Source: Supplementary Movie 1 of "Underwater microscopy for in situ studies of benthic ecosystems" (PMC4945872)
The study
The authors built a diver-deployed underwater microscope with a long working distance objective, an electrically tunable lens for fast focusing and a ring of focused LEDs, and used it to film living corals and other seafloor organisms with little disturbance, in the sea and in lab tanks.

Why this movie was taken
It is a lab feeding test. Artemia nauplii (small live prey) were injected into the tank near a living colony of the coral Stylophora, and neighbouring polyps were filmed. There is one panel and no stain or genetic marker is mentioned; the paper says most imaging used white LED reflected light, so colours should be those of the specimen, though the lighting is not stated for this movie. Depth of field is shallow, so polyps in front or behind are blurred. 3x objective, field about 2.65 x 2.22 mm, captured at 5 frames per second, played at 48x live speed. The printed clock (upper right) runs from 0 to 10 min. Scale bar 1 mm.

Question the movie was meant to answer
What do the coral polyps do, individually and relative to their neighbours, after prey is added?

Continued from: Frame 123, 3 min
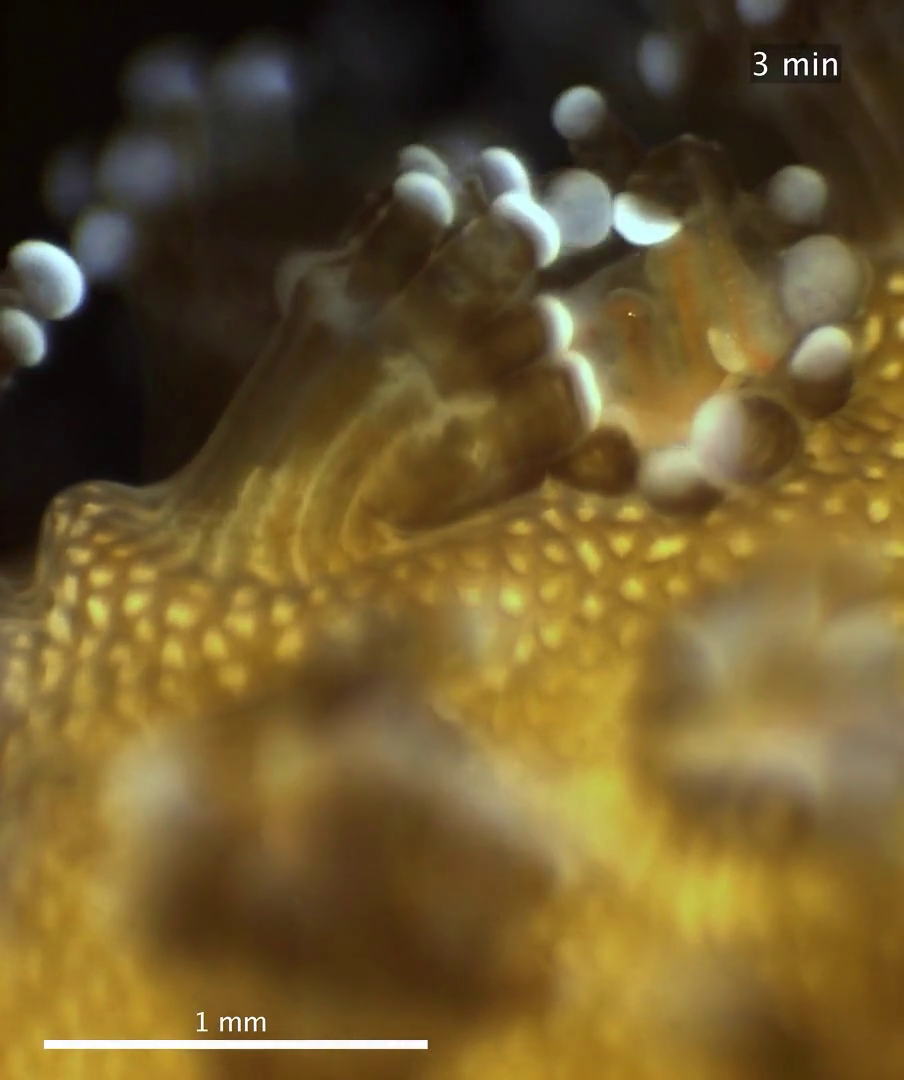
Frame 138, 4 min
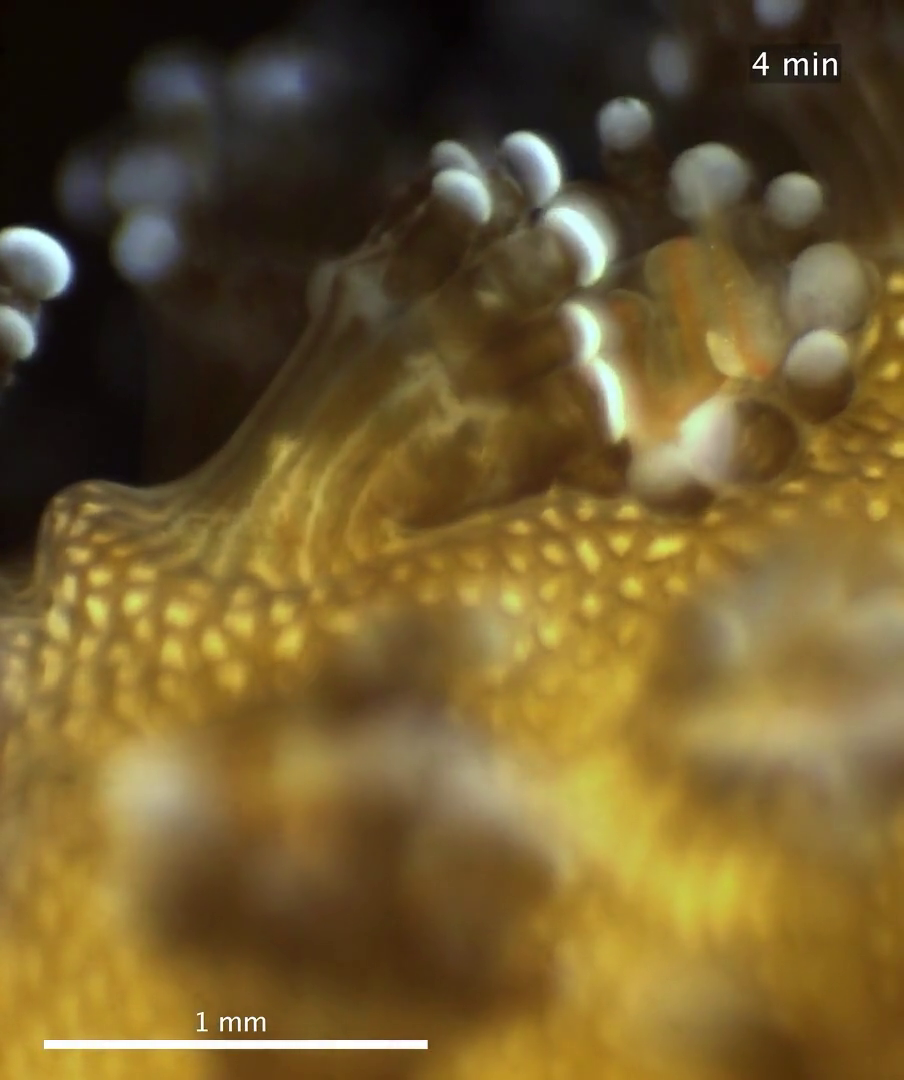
The feeding polyp now uncurls part of its crown just as the neighbor folds farther over it. A far-side tentacle, which had been arched with its pale tip turned toward the catch, flips its tip up and away within seconds midway through, moving about 0.15 mm in all, then stays upright. The speed suggests active muscle contraction on its outer side. Its tip had come very close to that of the rear tentacle, so touch may have triggered it, making this the first possible recoil; routine repositioning would look the same. The prey beneath are left in place and easier to see, so this tentacle was not their main anchor.

The neighbor's upper tentacle advances steadily by about 0.13 mm and slides in front of the rear tentacle, which shifts far less, so it is now mostly overlapping it. Its first and middle tips each gain about 0.07 mm, so the earlier stall was temporary. Swallowing or prey transfer is still not visible.

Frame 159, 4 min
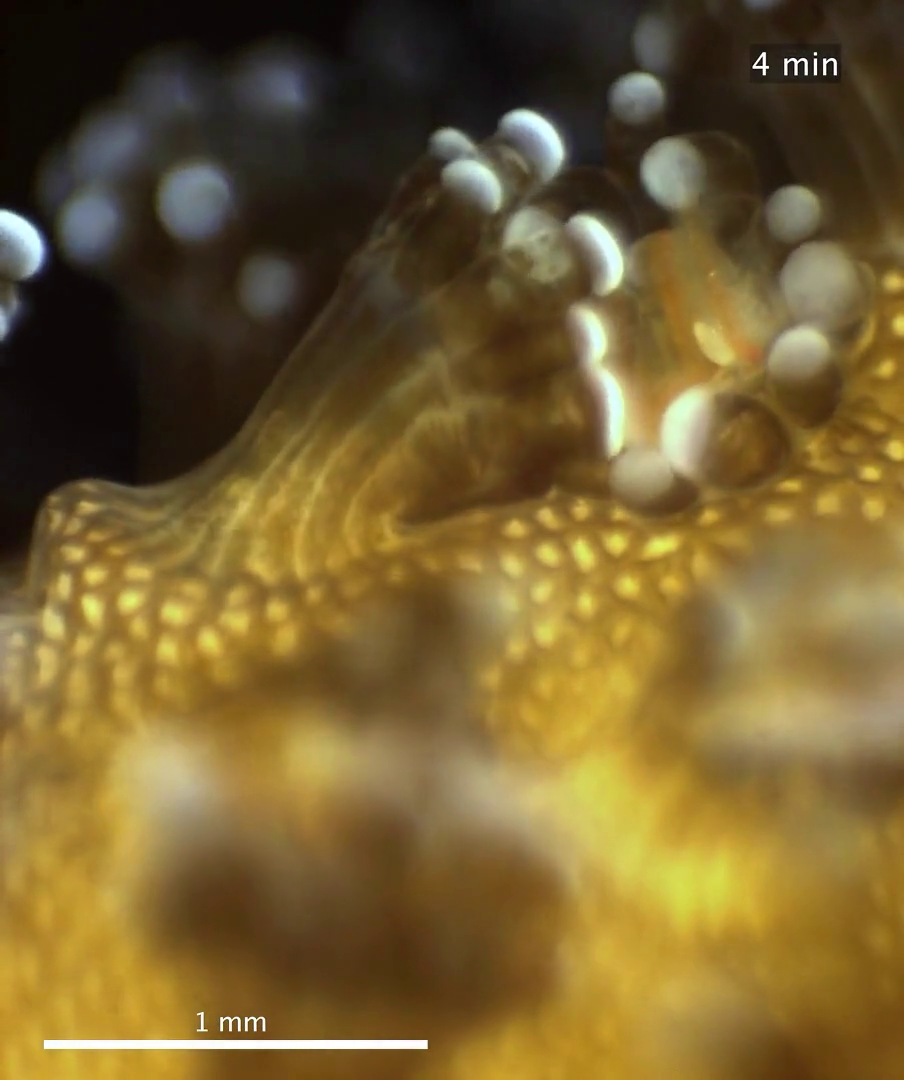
The neighbor's reach over the catch is now slowing. Its upper tentacle gains only about 0.04 mm toward the prey and its two lower tips stay almost in place, while the top of its crown lifts by roughly 0.06 mm. It may have reached the limit of its bend or be braced against the feeding polyp; holding prey is possible but not shown.

The feeding polyp now does more of the moving. A tentacle behind the prey leans about 0.1 mm toward the neighbor, and front and far-side tips shift inward by about 0.05 mm, perhaps closing around the food. Sustained withdrawal from contact therefore looks unlikely. The orange-cored *Artemia* remain, without visible swallowing.

Early in the interval, a polyp behind the neighbor swings one tentacle quickly into view, and a second tip emerges beside the neighbor's column. Both then drift slowly. The quick start suggests muscle action rather than inflation alone, but its trigger, whether prey scent, touch or routine movement, is unknown.

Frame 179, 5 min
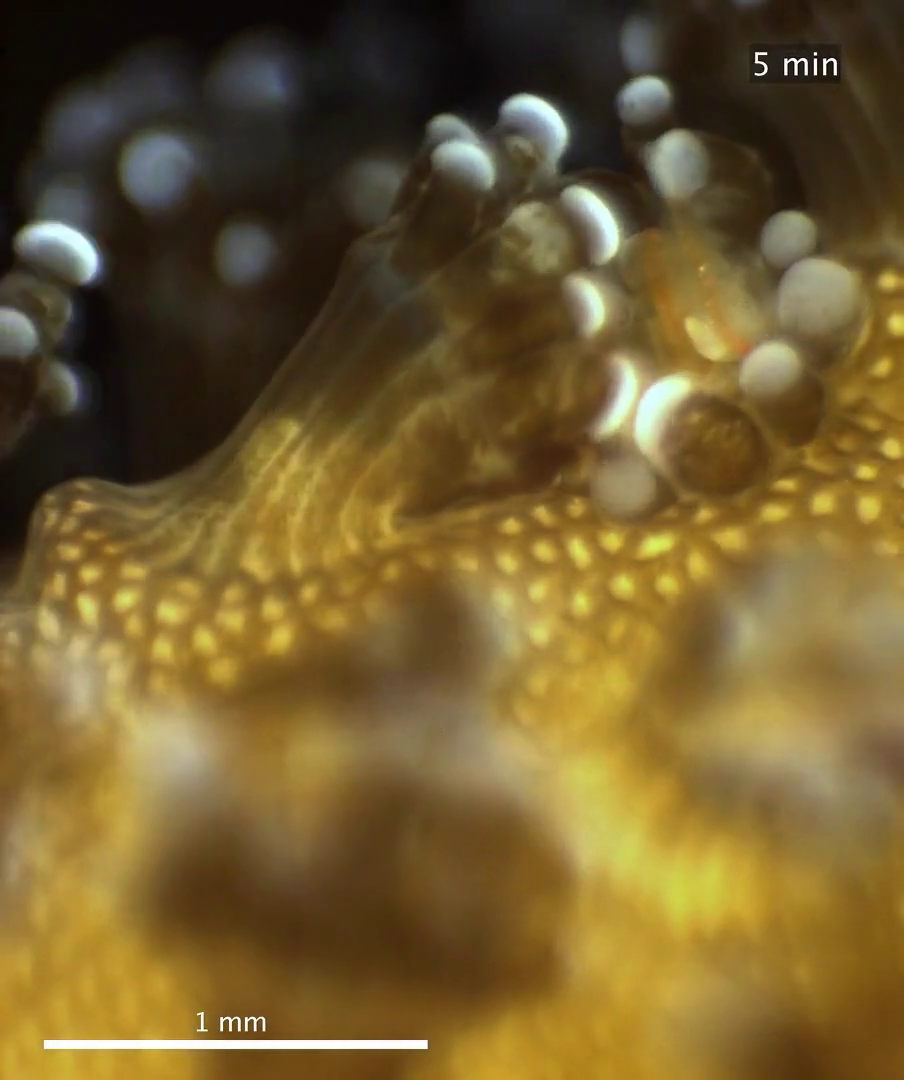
The neighbor now opens its crown over the catch instead of reaching farther. Its upper and middle tips lift by about 0.06–0.08 mm while its lowest stays near the prey, widening the gap between the lower two. Continued filling of the gut cavity probably contributes. The feeding polyp's front tentacles lean about 0.07 mm toward that lowest tip, so the polyps still crowd together without obvious recoil. The *Artemia* stay held, though a front tentacle now hides some of the orange area.

The blurred polyp behind expands its crown by roughly 0.1 mm, mostly early, then pauses. The polyp beyond the neighbor first drifts slightly away, then late on swings several tentacles about 0.15–0.2 mm toward it within seconds. Such separate timing argues against one colony-wide signal or a simple current, and the speed suggests muscle action.

Low in the neighbor's column, a yellowish, granular patch gradually rises and rounds up. It may be a mesenterial fold or material in the gut cavity; it is not evidence of swallowed prey.

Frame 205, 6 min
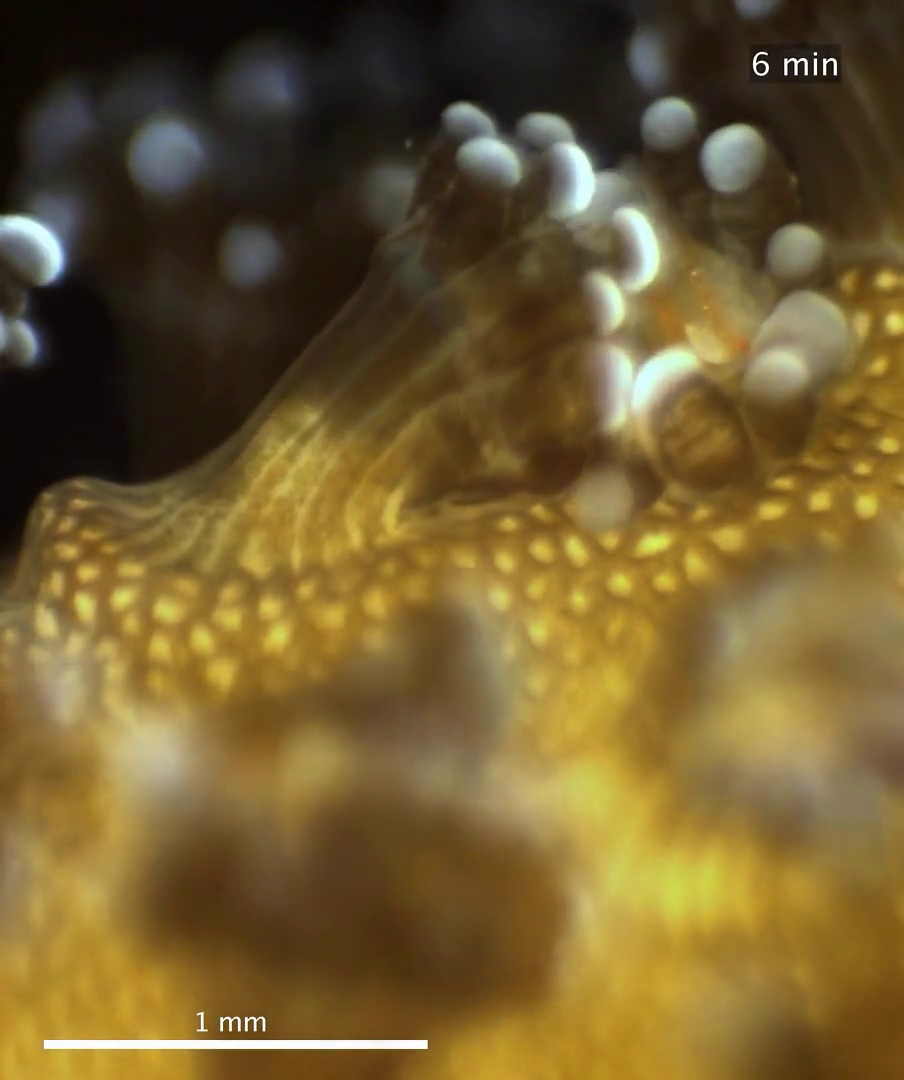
The neighbor resumes reaching over the catch, so its earlier slowing was a pause rather than the limit of its bend. Its upper tentacle advances about 0.13 mm toward the prey, and late on its topmost tentacle folds down the same way by roughly 0.15 mm within seconds. That speed suggests longitudinal muscle shortening rather than slow filling. Its lowest tip stays put while a front tentacle of the feeding polyp leans against or across it, still without obvious recoil.

The feeding polyp's far-side tentacle leans away by about 0.14 mm, gradually and then stops, which spreads that side of the crown as the neighbor closes in. One farther round folds inward, so its tentacles act separately. The first eye-bearing *Artemia* remains covered by the neighbor's tentacles; the red spot still in view belongs to the second one, on the far side, with a pale body beside it. That spot barely moves, and less orange shows mainly because tentacles cover it, so neither swallowing nor theft is shown.

The polyp beyond the neighbor swings away, back and away again by under 0.1 mm, so its earlier approach was not sustained and may be routine flexing.

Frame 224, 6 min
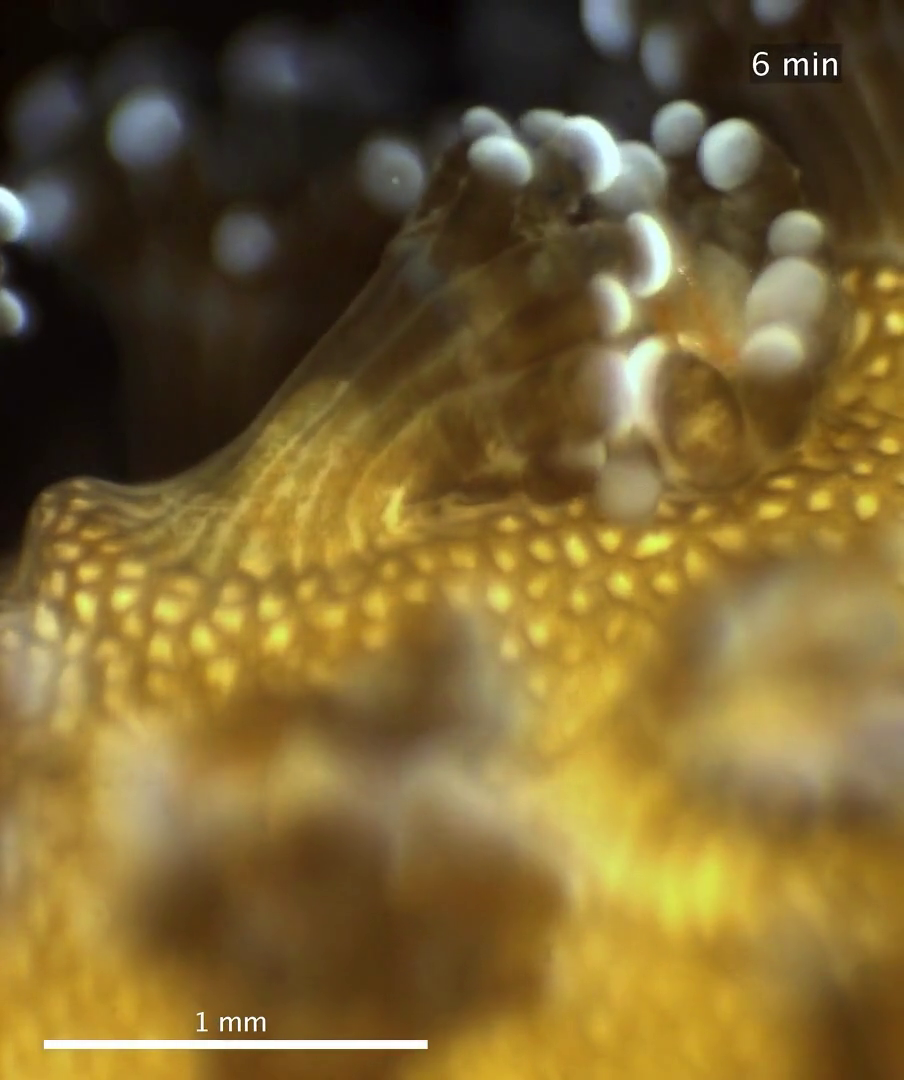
The feeding polyp now turns a front tentacle from its catch toward the intruding neighbor. Early on, the pale tip rises and broadens over the second eye-bearing *Artemia*, briefly hiding the pale body beside its eye spot; late in the interval it pivots within seconds to face the neighbor's lowest tip. This probably reflects longitudinal muscle shortening on that side. Touch could have prompted it, but the tips stay pressed together or overlapping, so recoil again looks unlikely. Any cnida discharge cannot be seen, and clonemates usually tolerate contact.

The neighbor advances only about 0.04 mm, so its reach pauses again. Bright golden, granular tissue continues to spread up the base of its column between the mesentery-like lines, as it has since about 3 min; it could be mesenterial tissue or gut contents, or just the wall catching more light as it bends. The feeding polyp's far-side tips rise and draw inward by up to 0.1 mm, suggesting renewed closing around food. The second eye spot hardly moves and the pale body partly reappears, so the temporary loss was covering, not swallowing.

The polyp beyond the neighbor lifts by nearly 0.1 mm, then partly sinks, while another behind the feeding polyp brings a new tentacle into view. Their separate timing still fits local control.

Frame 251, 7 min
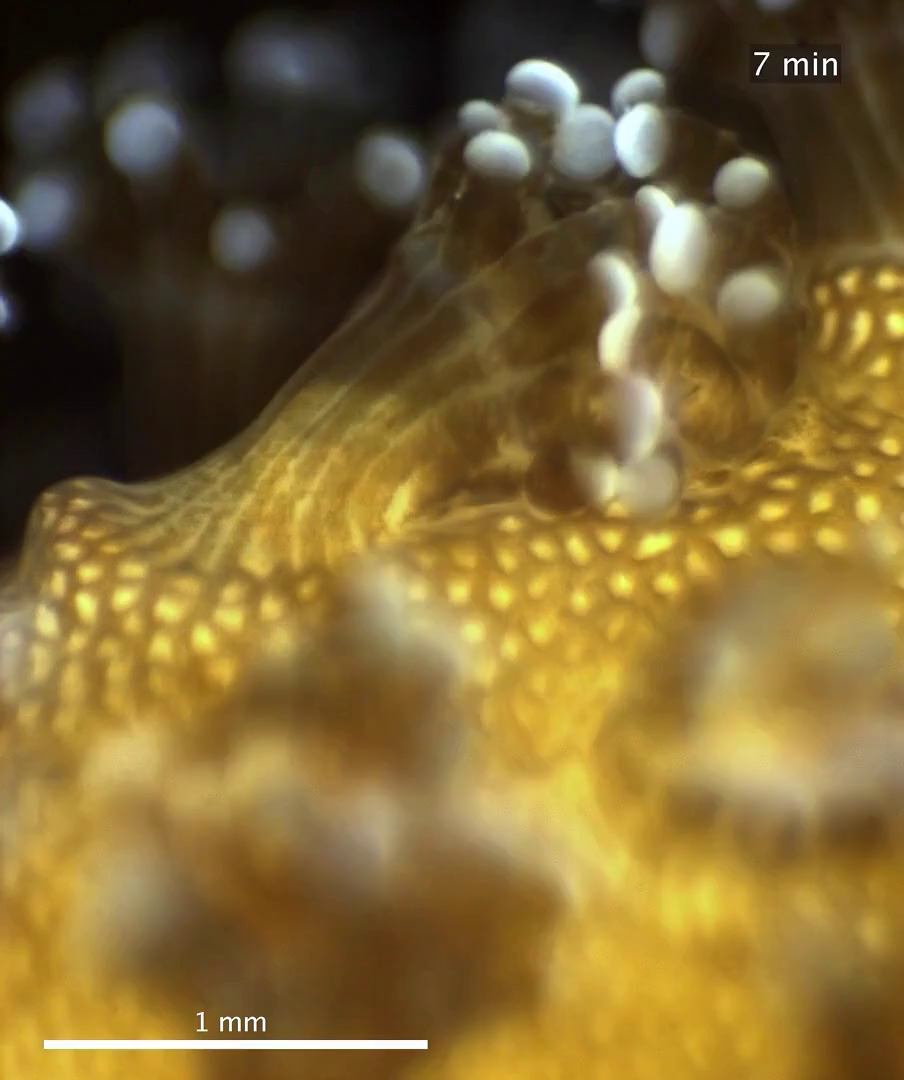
The feeding polyp now closes over its catch and leans into the neighbor, reversing the pattern in which the neighbor did most of the reaching. Its far-side tips travel inward and upward by about 0.15–0.3 mm. The largest moves slowly, then swings within seconds against the neighbor's upper tip, while the front tentacle wedges its pale tip between the neighbor's middle and lowest ones. Longitudinal muscle shortening probably drives the quick swing. The outer edge of its translucent crown also shifts inward and exposes more coenosarc, so the whole polyp is bending, not just its tentacles.

The neighbor partly unfolds: its topmost tip lifts away by about 0.2 mm, quite steadily. It may be pushed, retreating or simply repositioning, but its lower tips stay pressed among the other polyp's tentacles.

The second *Artemia*'s red eye spot and most of the remaining orange material disappear as tentacles converge. This is the strongest sign so far that food is being enclosed, but covering is enough to explain it, and neither swallowing nor transfer can be seen.

A blurred polyp on the nearer face extends by roughly 0.1–0.15 mm; how quickly cannot be told, because video compression refreshes that defocused area in steps.

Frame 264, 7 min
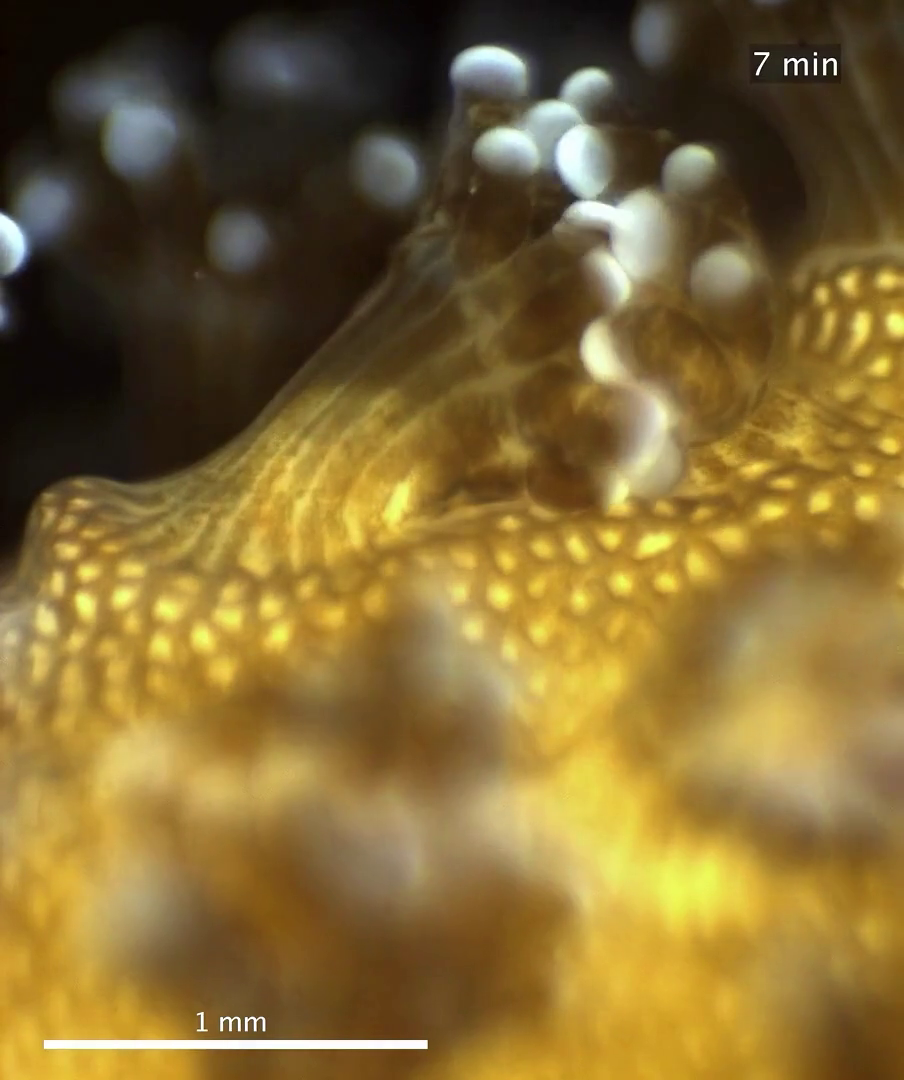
The two crowns are now pressed together along a tight seam. Where they meet, the pale tips flatten into an interlocking zigzag, and the tentacles behind look shorter and rounder, as expected if their longitudinal muscles shorten around trapped fluid. This makes sustained contact more convincing than simple overlap.

The feeding polyp continues its slow closing lean: its far-side tips gain about 0.1 mm and its outer wall draws in, exposing more coenosarc. The neighbor keeps yielding, its topmost tip lifting away by about 0.14 mm. Late on, a tip that had been slipping behind the feeding polyp's largest one reappears flattened on the neighbor's side within seconds. It probably belongs to the neighbor and was pushed back or withdrew, but its owner is uncertain.

The eye spot stays hidden, so enclosure remains likely, with swallowing still unproven. A blurred polyp on the nearer face shifts gradually toward the pair by about 0.1 mm, while polyps behind barely move, which argues against a broad current.

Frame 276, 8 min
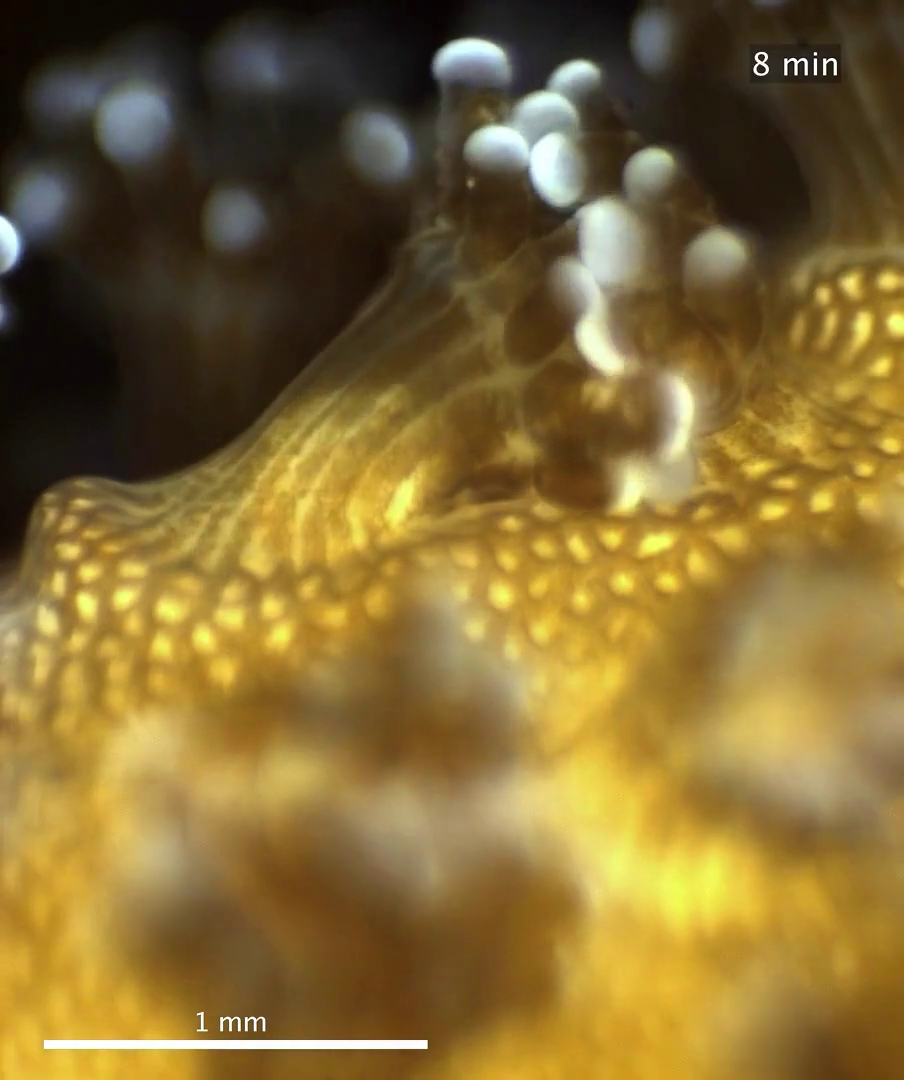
The contest along the seam now splits by level. Higher up, the feeding polyp keeps closing: its large tip and the one above it move steadily toward the neighbor by about 0.08–0.1 mm, while the neighbor's topmost tip lifts away another 0.05 mm. Lower down, the neighbor's tentacle gradually pushes the other way, its pale tip advancing about 0.08 mm and turning nearly edge-on against the feeding polyp's tentacles. A current or whole-column retreat would not move the two levels in opposite directions, so separate control of tentacle muscles, combined with pushing between fluid-stiffened bodies, fits better. The neighbor is therefore yielding only in its upper crown.

The flattened tip that had reappeared at the seam is gradually covered again by the feeding polyp's largest tip, so it was not lasting withdrawal. The tips stay pressed together without sudden recoil, which keeps tolerance between clonemates likely. The eye spot remains hidden; enclosure persists, but who swallows the *Artemia*, if either, cannot be seen. A polyp behind shifts one tip by about 0.06 mm while others barely move.

